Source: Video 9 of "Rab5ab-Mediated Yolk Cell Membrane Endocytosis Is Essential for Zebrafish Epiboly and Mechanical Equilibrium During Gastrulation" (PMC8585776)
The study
The authors ask what membrane uptake (endocytosis) in the yolk cell does during zebrafish epiboly, the spreading of the blastoderm over the yolk. They inject morpholinos against rab5ab, a small GTPase gene of the endocytic pathway, into the yolk syncytium at the 512-1024-cell stage, so that only the yolk cell is targeted ("YMO").

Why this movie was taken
To compare movements inside the yolk between siblings. Left: control morpholino; centre: rab5ab YMO, medium dose (4 ng); right: rab5ab YMO, high dose (8 ng). Green fluorescence is membrane-GFP (β-actin:m-GFP), imaged by two-photon microscopy in a meridional section about 350 µm deep. Green arrows are velocity vectors computed by particle image velocimetry (PIV). The printed clock runs from 00:00 to 12:20 (hours:minutes), about 5 min per frame if evenly spaced. The movie caption gives the scale bar as 100 µm, but a related figure gives 200 µm, so it is uncertain. The poles are not labelled.

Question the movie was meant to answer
How do yolk granule movements and embryo development over time compare between control and the two rab5ab morpholino doses?

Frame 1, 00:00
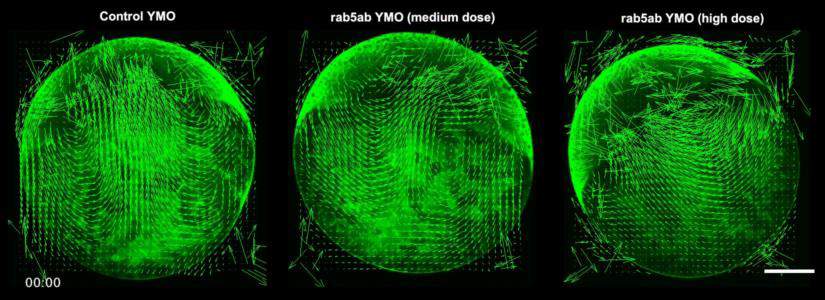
The zebrafish blastoderm sits as a cap of cells on one large yolk cell. Its outer enveloping layer is anchored at the margin to the yolk syncytial layer, a nucleated cytoplasmic sheet over the granule-filled yolk. In epiboly, the margin advances toward the vegetal pole, pulled by a contractile actomyosin belt in the yolk cell, while yolk membrane ahead of it is internalised by endocytosis. Rab5 proteins direct internalised vesicles to early endosomes, so yolk-targeted rab5ab knockdown tests whether this uptake helps drive the advance and the coupled yolk flow.

Epiboly is already under way: membrane-GFP marks each blastoderm as a bright crescent tapering to its margins, so the animal pole is probably uppermost, tilted in the high-dose embryo. The control yolk circulates in two roughly mirror-image whorls flanking a central stream, consistent with the known pattern of animalward flow along the axis and return flow near the surface. The medium-dose yolk also swirls, less symmetrically. The high-dose yolk shows one broad, skewed sweep; the jumbled vectors in the dark zone under its cap, like those outside the embryos, are probably tracking noise. The control cap spans roughly 145–155° of the section and the knockdown caps about 160–165°, so neither knockdown starts behind, but with different tilts one frame cannot separate a rab5ab effect on flow from orientation.

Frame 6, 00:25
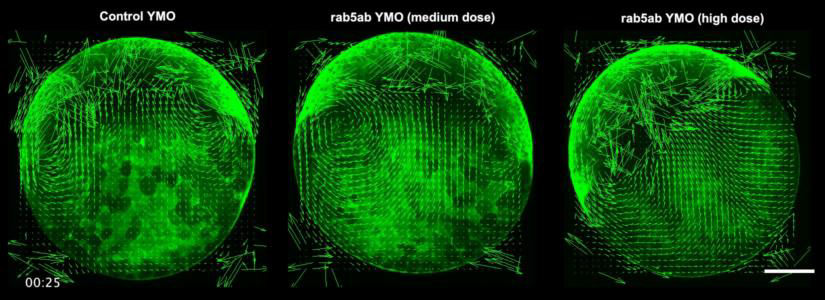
The control embryo keeps its paired yolk whorls, but strong circulation has retreated toward the blastoderm. Vectors in the vegetal half shrink progressively, leaving large granules there as dark, GFP-poor bodies that barely stream, while turning flow persists beside both margins. This fits drive from the surface near the margin, where the yolk cell's cortex probably drags on the adjacent yolk; a lull in deep flow could reflect a temporary change in that drag.

The medium-dose yolk repeatedly reorganises, ending with a clear whorl on one side and a weaker counterpart, so its circulation is intact but less steady. Neither its margin nor the control's clearly advances.

In the high-dose embryo, one margin shifts vegetally while the opposite one recedes, suggesting that the whole embryo rolled. The broad sweep I described earlier, which briefly strengthens, curves and then weakens, may therefore be partly rotation rather than yolk streaming, and cannot yet be credited to rab5ab loss.

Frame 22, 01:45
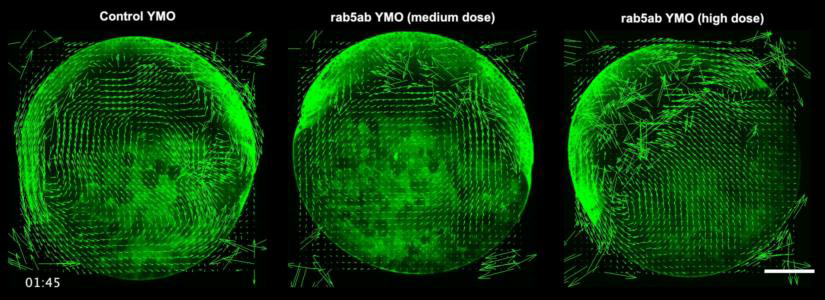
The control blastoderm now spreads over its yolk: both margins move vegetally, the cap thins over the animal pole, and membrane-GFP extends in longer, narrower flanks. The thinning fits radial intercalation, known to drive zebrafish blastoderm spreading. Yolk flow strengthens, weakens and returns, ending with turning flow beside both margins and vectors reaching the vegetal half again. The earlier deep lull was therefore temporary, and advance does not require steady streaming.

The medium-dose margins move much less. Its clear whorl has gone, leaving weak flow across most of the vegetal yolk and stronger streaming along one side. The high-dose margins also creep only slightly. Because they no longer shift in opposite directions, the turning flow beside one margin and the broad stream beyond it are probably genuine yolk movement, not mainly rolling.

Slower spreading with less organised circulation is consistent with impaired yolk-cell uptake weakening the margin's pull. A less advanced start does not explain the lag, because neither knockdown cap covered less of the section than the control's at 00:00, but one embryo per dose leaves the cause provisional.

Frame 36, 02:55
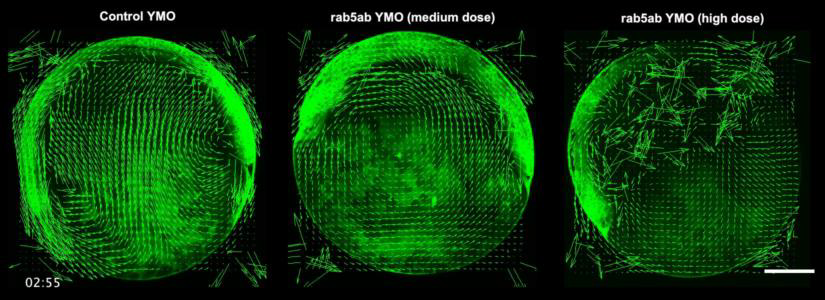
The control yolk cell keeps a central stream between flanking return flows. Deep flow is weak again around 02:10 to 02:30, then by 02:55 long vectors sweep most of the yolk and curve beside the margins. This second recovery supports fluctuating drive rather than lost circulation, although a small shift of the embryo could lengthen some vectors. The blastoderm flanks lengthen modestly, more clearly on one side.

The medium-dose yolk regains coherent movement, arching beneath the cap and running sideways through the vegetal half, more like a broad loop than paired whorls. Its cap stays thicker than the control's and one margin creeps vegetally, so its yolk can still flow while spreading lags.

In the high-dose embryo, one margin creeps vegetally, but turning flow beside it fades and vectors shorten through much of the yolk. That suggests weakening marginal drag, possibly from impaired uptake. The growing patch of jumbled vectors under its dimming cap is probably failed tracking, so flow there is unknown.

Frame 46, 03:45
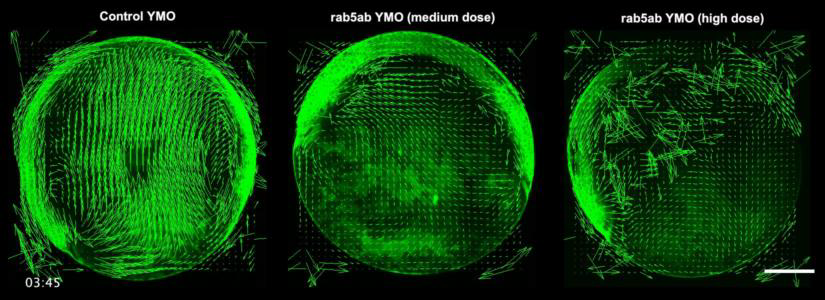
The control blastoderm spreads faster while its yolk circulates more strongly. Both flanks thin and extend vegetally, and the margins now lie well into the vegetal half. Long vectors fill the central stream, and the whorl beside one flank stretches along the advancing tissue. This fits marginal pull and yolk flow strengthening together, probably through cortical drag, but does not show which drives which. The vector-free patch at 03:35, which shrinks by 03:45, sits amid the longest vectors, so it is probably failed tracking rather than still yolk.

The medium-dose embryo separates flow from advance: its yolk streams beneath the cap in bouts, while vegetal flow is mostly weak. The cap stays thick and the margins barely move.

The high-dose yolk regains a coherent stream from about 03:05 to 03:35, then weakens again, so the fading I attributed to weakening marginal drag was at least partly fluctuation. Its visible margin hardly advances. The widening lag at both doses supports a need for yolk rab5ab in spreading, though with one embryo each.

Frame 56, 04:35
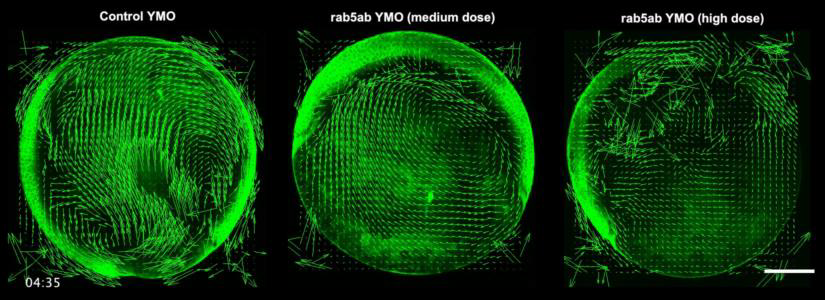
The control embryo moves into late epiboly: both margins round the vegetal yolk and converge on the pole, leaving only a small uncovered gap. Past the equator, the yolk cell's actomyosin belt is known to act partly as a purse string, so circumferential constriction probably now adds to the vegetalward pull. Yolk streams strongly inward from beside the margins and up the axis until about 04:20. The stream then weakens in the animal half and skews, with unequal whorls either side, perhaps as the margins converge unevenly. The vector-free patch grows during fastest flow and nearly fills when vectors shorten at 04:25, strengthening the case for failed tracking.

The medium-dose yolk gains a broader, stronger loop beneath its cap, yet the cap stays thick and its margins barely creep. Circulation alone is therefore not enough for rapid spreading.

The high-dose yolk streams coherently around 04:10, then subsides; its visible margin advances slightly. Both knockdowns now lag far behind, but the data do not clearly rank the doses.

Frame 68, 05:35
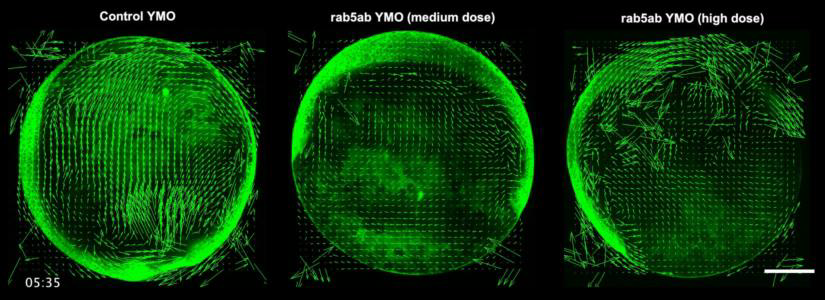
The control blastoderm completes epiboly: its two margins converge, and by about 05:05 to 05:10 membrane-GFP runs unbroken around the vegetal pole in this section. This fits the known final purse-string closure by the yolk cell's actomyosin belt. The unequal whorls fade as the gap shuts, while the yolk stream straightens and fans out animalward from the closure site, so the converging margins probably squeeze or drag yolk inward. From 05:10 the control panel, vectors included, no longer changes at all, so its recording has probably ended on a held frame; the persistent arrows are not evidence of continuing flow.

The medium-dose yolk keeps its broad loop until about 05:15, then flow weakens through the vegetal half. The loop really carries yolk: a bright yolk body moves sideways by about 4% of the embryo's diameter during this hour. The margins barely creep and much yolk stays bare. The high-dose yolk streams weakly while its visible margin advances slightly; the coherent vectors along its cap could be tissue movement or slight rolling. As the control closes, both knockdown blastoderms reach only roughly 60% epiboly, although neither began with less coverage. With yolk rab5ab targeted, spreading is therefore severely delayed, at this point by about the same amount at both doses.

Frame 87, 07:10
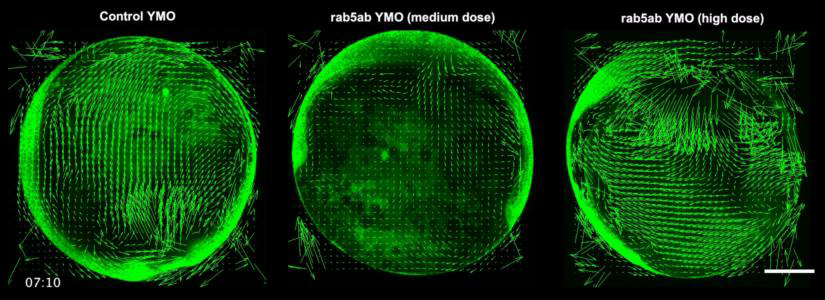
The medium-dose blastoderm is still spreading slowly: both margins creep vegetally, leaving much of the yolk bare. Membrane-GFP now marks a short thickening at each margin, more distinct than before beside a thinner flank. This could be cells accumulating in a germ ring, the thickened rim where mesendoderm internalises, so gastrulation movements may continue despite delayed epiboly, although the section does not resolve internalising cells. The yolk streams sideways or arches beneath the cap in bouts, with little flow by 07:10. The strongest bout, at 06:35, lasts one frame, includes the blastoderm and coincides with a slight shift of the whole outline, so it is embryo movement rather than circulation.

The high-dose yolk moves weakly until 06:55, while its visible margin inches vegetally. The blastoderm bulges into the yolk near the animal side above a thinner flank, probably because cells heap up or the tissue contracts. At 07:00 coherent sideways vectors fill much of the yolk; by 07:05 very long ones sweep around a vector-free patch, where tracking probably fails, and they are still long at 07:10. The covered side of the outline stays in place, so the yolk itself is suddenly moving, probably through deformation or contraction of the yolk cell, rather than the embryo rolling or normal circulation returning. A mechanical imbalance from impaired uptake is possible but not shown. The control remains held, so live comparison has ended.

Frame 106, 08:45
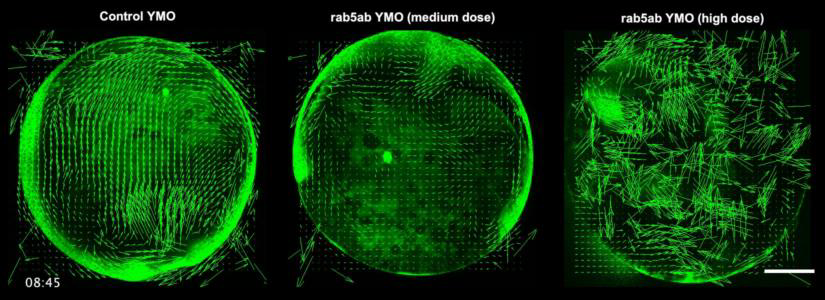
The high-dose embryo loses its integrity, most likely because the yolk cell ruptures. Long coherent vectors persist at 07:15; from 07:20 they are mostly disordered and report failed tracking. At about 07:40 to 08:00 the vegetalward flank rounds up and buckles into the yolk while the outline beside it bulges outward; by 08:15 the smooth outline there has broken and diffuse membrane-GFP lies outside it. By 08:45 only a shrunken GFP-rich clump remains of the animalward flank. The sudden yolk movement from 07:00 was therefore probably the onset of this collapse. Another high-dose embryo from this study, filmed in bright field, pinches at its margin and then bursts, so two-photon damage is unlikely to be the whole cause. Premature constriction of the margin bursts the yolk in betty boop mutants (PMC2652113) and could do so here, as could unrelieved surface tension, toxicity or injection damage.

The medium-dose embryo stays intact, and both margins still creep vegetally above bare yolk, keeping their thickened rims. Near the animal pole its blastoderm bulges inward from about 07:45, and a dark gap opens under the flank beside it by 08:15. The bulge is probably the head end of the forming axis, because another medium-dose embryo in bright field builds a head over uncovered yolk. Vectors at the bulge point inward and the yolk turns around it; deeper flow is mostly weak apart from a sideways bout at 08:40. The control is still held.

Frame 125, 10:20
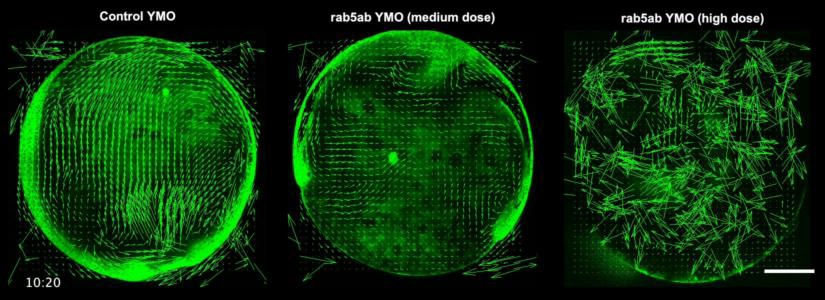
The medium-dose blastoderm is only creeping: its margins advance at roughly half their earlier pace and keep their thick, rounded rims, leaving the vegetal yolk bare about five hours after the control closed. Its flanks thin behind the rims, and the dark gap between one flank and the yolk widens beside the persistent inward bulge. Deep cells may be leaving the flanks as they converge toward the forming axis and collect at the rims and animal pole, as would be expected if gastrulation movements continue despite slow epiboly. Stretching of the tissue under weak marginal pull, with partial separation from the yolk, could look similar; the section shows neither cell paths nor attachment.

Its yolk shows sideways bouts around 09:00, 09:50 and 10:10, falls nearly quiet between the first two, and by 10:20 turns more locally beneath the bulge. A bright yolk body drifts smoothly one way, by only about 2% of the embryo's diameter, without jumping during the bouts. There is slow net transport, but it does not bring rapid spreading.

The high-dose embryo's last GFP-rich clump is gone by 09:00, consistent with complete collapse. Its panel is unchanged thereafter, so, like the control, it is probably held and gives no further evidence.

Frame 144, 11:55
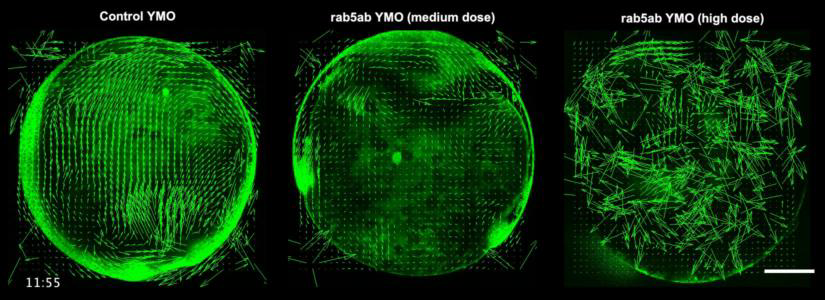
The medium-dose embryo still edges through late epiboly, its margins creeping vegetally by only a few degrees of arc each in more than an hour and a half, with the vegetal yolk bare. Inside one flank, the GFP-rich inner layer thins and becomes patchy, leaving clumps at the rim and closer to the animal pole and only a thin outer layer spanning much of the space between. The inner cells are probably deep cells under an enveloping layer that stays continuous. They may be converging toward the forming axis and so vacating this flank, crowding at the rim, or losing cohesion where the flank stretches; cells could also leave the optical section.

The yolk is quiet through much of its depth at 10:35, then shows parallel sideways vectors at 10:40 and, almost throughout, at 10:50 without a clear return flow. A small embryo shift may explain the 10:50 burst, whose vectors run through the cap too, and perhaps some sideways bouts I earlier treated as streaming. Later motion is local or arches beneath the persistent bulge, then weakens by 11:55. The bright yolk body keeps drifting one way until about 11:25 and then nearly stops, having moved less than 2% of the embryo's diameter, so net transport near it is slow and fading. The control and high-dose panels remain held.

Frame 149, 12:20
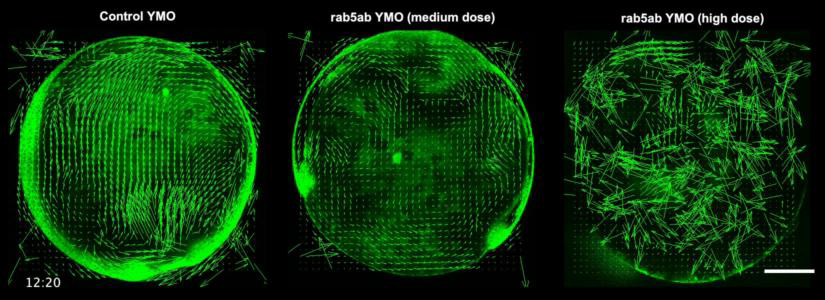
The medium-dose embryo ends the movie at roughly 80% epiboly, judged from this section: one thick rim creeps vegetally by a barely detectable amount, the other hardly moves, and the vegetal yolk stays uncovered about seven hours after the control closed. Its outer layer remains continuous over the thinned flank and the inward bulge, probably the head end of the axis, persists. The tissue is intact but spreading is now very slow.

The yolk moves without a stable pattern. It arches beneath the cap at 12:00, shows sideways vectors across much of its depth at 12:05, then turns locally beside one flank before weak, broader turning by 12:20. The bright yolk body does not measurably shift, so these changing motions give almost no net transport there. Fluctuating cortical tension or slight embryo movement could produce them.

Overall, yolk-targeted rab5ab knockdown accompanies delayed, increasingly slow spreading and disordered circulation, probably because impaired uptake weakens marginal pull. In other work, yolk knockdown of rab5ab reduced uptake and slowed the actomyosin flow that builds the marginal belt (reviewed in PMC12912265). Neither is measured here, and with both other panels held and one embryo per dose, toxicity remains a possible contributor.

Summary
The yolk cell helps pull the zebrafish blastoderm vegetally: its actomyosin belt draws on the margin while yolk membrane is internalised ahead of it. Marginal cortical flow probably drags nearby yolk, with animalward return flow along the axis. The control shows paired whorls around a central stream at 00:00. Its flow weakens around 00:25 and 02:10–02:30 but recovers; from 03:45 faster spreading accompanies strong circulation. The margins round the vegetal yolk by 04:35 and close around 05:05–05:10, after which the panel is held. Both knockdown embryos, which began with no less coverage, are then at only roughly 60% epiboly. The medium-dose yolk swirls in less stable loops, often beneath the cap. Its margins creep unequally and ever more slowly, reaching roughly 80% epiboly by 12:20 with thick rims still bordering bare vegetal yolk. The high-dose yolk streams in skewed bouts while its visible margin advances slightly. A sudden internal yolk movement from 07:00 to 07:15 precedes collapse, obvious by 08:45, probably from yolk-cell rupture. Reduced endocytosis weakening marginal pull could explain both delays, but the movie measures neither uptake nor tension.

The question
The movie answers this partly. It clearly shows different outcomes: the control closes, the medium-dose embryo remains open and the high-dose embryo is lost (05:10, 08:45, 12:20). Control yolk granules move in paired, though fluctuating, whorls that turn into an inward, animalward stream near closure; medium- and high-dose yolk moves less symmetrically and less persistently (02:55, 05:10). Knockdown therefore disrupts the flow pattern without abolishing movement: bright yolk bodies in the medium-dose embryo still drift, but only by a few per cent of its diameter over hours. Some of its sideways vectors, most clearly at 06:35, are small whole-embryo shifts. Before collapse, the two doses spread by similar amounts, so they differ mainly in survival; tilt and tracking failure obscure the high-dose flow. A late start does not explain the delay, but one embryo per condition and held panels prevent a firm dose or causal conclusion.

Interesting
First, control circulation fades and recovers before closure. Marginal drag may pulse; I am moderately sure of the lulls but unsure of the cause. Imaging myosin and tracking granules at shorter intervals, after correcting for embryo drift, would test this.

Second, the medium-dose flanks thin behind thick rims while an animal-side bulge persists (08:45, 12:20). The shape change is clear; the cause is not. The bulge is probably a forming head, since another medium-dose embryo in bright field builds a head and axis over open yolk. Gastrulation movements may thus continue while epiboly lags, with deep cells converging away from the flanks; loss of cohesion along a stretched flank is the alternative. Three-dimensional nuclear tracking with an enveloping-layer marker, plus mesendoderm and neural markers, would distinguish these.

Third, the high-dose blastoderm deforms before the embryo collapses (07:00–08:45). Another high-dose embryo in bright field pinches at its margin and bursts, so collapse recurs without two-photon light, but its link to rab5ab remains open. Premature marginal constriction, as in betty boop mutants (PMC2652113), membrane-tension failure, toxicity and injection damage all fit. Rescue by morpholino-resistant rab5ab mRNA in the yolk, more unimaged siblings, and cortical laser cuts to compare tension would help separate them.

